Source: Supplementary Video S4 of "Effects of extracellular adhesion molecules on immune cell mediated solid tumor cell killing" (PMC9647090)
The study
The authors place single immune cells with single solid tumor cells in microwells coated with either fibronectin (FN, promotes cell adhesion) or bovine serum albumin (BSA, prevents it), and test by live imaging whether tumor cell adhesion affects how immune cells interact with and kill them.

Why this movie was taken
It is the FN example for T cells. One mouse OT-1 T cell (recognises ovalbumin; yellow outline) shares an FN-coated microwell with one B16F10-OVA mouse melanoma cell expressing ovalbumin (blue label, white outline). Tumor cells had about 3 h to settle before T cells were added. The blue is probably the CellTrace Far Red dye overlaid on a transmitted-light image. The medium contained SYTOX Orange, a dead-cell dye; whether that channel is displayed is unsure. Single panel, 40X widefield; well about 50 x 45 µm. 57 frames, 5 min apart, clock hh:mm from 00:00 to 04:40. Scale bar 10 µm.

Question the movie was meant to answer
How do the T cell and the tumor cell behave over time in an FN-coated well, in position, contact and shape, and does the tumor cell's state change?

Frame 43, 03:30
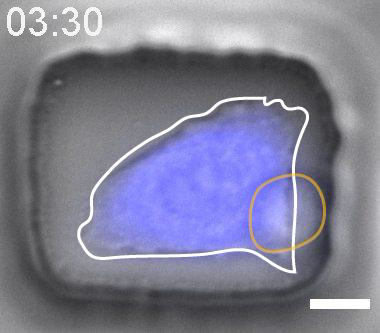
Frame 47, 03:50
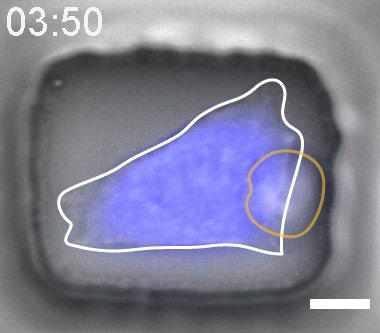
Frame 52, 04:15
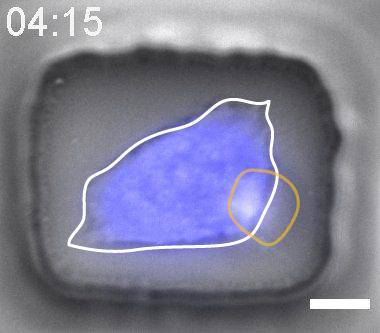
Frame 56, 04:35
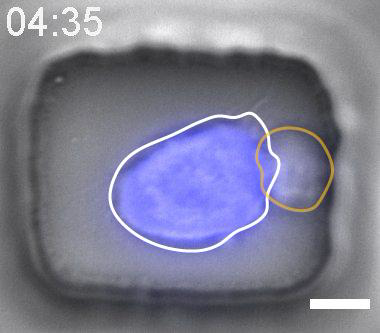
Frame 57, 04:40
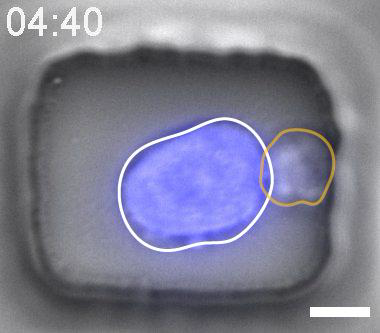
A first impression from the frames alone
Adhesions are lost one site at a time, ending in complete rounding within about half an hour. Seen: after more than three hours of spreading, the spike is gone by 04:00, the far foot by 04:25 and the arm by 04:40, leaving a compact oval of about half the former area with dye retained. Known: mitotic entry, caspase activation and strong Rho-driven contraction can each dismantle focal adhesions. Inference: sequential loss after an hour of shrinkage suggests contraction beating the weakest grip each time, rather than sudden lysis. The cause is open, and filming stops just as the cause would show itself. In an assay that scores killing, mitotic rounding could be mistaken for an early hit.

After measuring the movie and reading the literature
Melanoma cell rounds up beside a T cell
In one filmed pair, after about three hours of spreading beside a T cell, a melanoma cell lets go of two corners of its fibronectin-coated well in turn, slides off a third, and draws in to about half its former outline; published work on the same cell pair treats such rounding as an early stage of T cell killing, but this movie stops before the outcome and cannot tell killing from cell division.

What cannot be tested comes first: there are no later frames, no displayed death dye, no chromatin label and no T-cell-free well, and this is one cell. The shape change is shown; its cause is not.

For three hours the melanoma cell's outline on fibronectin stays at 861 +/- 32 um2, with a T cell at its right edge. The outline then shrinks from about 03:00, faster after about 04:05, to 454 um2, 53% of plateau. The lower-right spike pulls in by about 6 um between 03:45 and 04:00; the lower-left foot does so between 04:15 and 04:30. The upper-right arm slips steadily from about 03:35 to the end. 'One site at a time' therefore holds for two of three tips. Drift is under a pixel, and dye and bright field shrink too, though by less (16-24% after 03:55), and the dye body had already fallen and partly recovered earlier. The dye at the foot withdrew by 03:00 and returned by 04:05, so tip withdrawal was not at first irreversible.

The cell has not visibly lysed. The one lysed melanoma cell available, in Video 3, swells to more than twice its area and loses its dye; this one contracts and keeps it. Absence of red is uninformative, because Video 3 shows none at lysis, although the same measurement detects SYTOX in Video 1. Nor is rounding quite complete: the final oval equals a 24-um disc, against about 17 um for the suspended B16 cell.

The likeliest reading, a little better than even, is the contraction stage of a T cell kill. The last frame coincides with the mean killing time on fibronectin, and published OT-I/B16-OVA imaging takes rounding as commitment, about 164 min before loss of label. That same delay makes the timing match loose, and T-cell overlap falls to 0.11 at the end. Mitosis is the main rival; spontaneous retraction is next, since HeLa arms in Video 2 withdraw without visible death. Contraction outpacing grip has a published basis but neither was imaged here.

The paper prints the rounded frame in Fig. 6A without comment. Its stated death criterion is dye entry, so the mis-scoring worry is a caution, not a demonstrated problem. The finding describes a familiar event correctly, in one cell, cut off before its outcome; only the order of tip withdrawal is unreported, and it has no count behind it.

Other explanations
1. Mitotic rounding, about 25%. For: smooth compact oval, retained dye, possible retraction fibre, large cell. Against: slow onset over more than an hour, a textured central region that could be a nucleus still visible at 04:35-04:40 (low confidence), slipping tips, not spherical. Not excluded.
2. Spontaneous or light-induced retraction, or sublethal damage followed by respreading, about 15%. For: dye foot withdrew and returned between 03:00 and 04:05; HeLa arms also withdraw in Video 2 without visible death by its end. Against: the last phase is about three times faster than the earlier decline and involves all tips. Needs later frames or T-cell-free wells.
3. Completed lysis by 04:40, under 3%. In 1 of 1 lysed B16 cells (Video 3) the outline swells 234 to 557 um2 and dye is lost (blue 99th percentile 67 to 12); here the cell shrinks and keeps dye.
4. Drawing, drift or focus artefact, under 3%.
Missing red is not evidence of life: the same test finds SYTOX in Video 1 (99th percentile of red minus green about 3 to 132) but none in Video 3, where the cell lyses; Fig. 6 lists no SYTOX colour, Fig. 5 does.

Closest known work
Nearest: PMC13670589 (opened, passages read). Same pair, OT-I and B16-OVA-GFP, 5-min frames; rounding is taken as morphological commitment, mean about 164 min before GFP loss; area and circularity measured. Differs: open culture for 48 h, and no site-by-site retraction on FN in the passages read. What is left as new is only the order of tip withdrawal in one FN microwell.
PMC10165398 (opened, passages read): partial de-adhesion of interphase HeLa drives ROCK-dependent contraction and further adhesion loss, with retraction fibres. Differs: Accutase/EDTA trigger, no T cell, about 15 min.
PMC8410835 (opened, passages read): OT1 hits on B16F10-OVA, death 1-2 h after the last perforin event; rounding not described in the passages read.
PMC10104879 (abstract only): mitotic cells reduce matrix adhesion before rounding.
PMC4011687 (opened; no match for rounding/retraction words).

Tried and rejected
A first outline fill failed in many frames and was replaced by an adaptive closing that recovered 56 of 57. The yellow T-cell outline could be filled in only some frames, so no T-cell time course is claimed beyond the overlaps quoted. Dye loss as a death sign: not seen, with Video 3 as positive control. Red as a death sign: absent but uninformative, because lysed Video 3 shows none. Strictly sequential loss of all three tips: rejected. Dye-mask corner distances support the spike's loss (11.5 um at 03:40 to 16.1 at 04:00) and the arm's slide, but show the foot withdrawing earlier and returning. Searches for lymphocyte-induced target detachment gave no closer match than those listed.

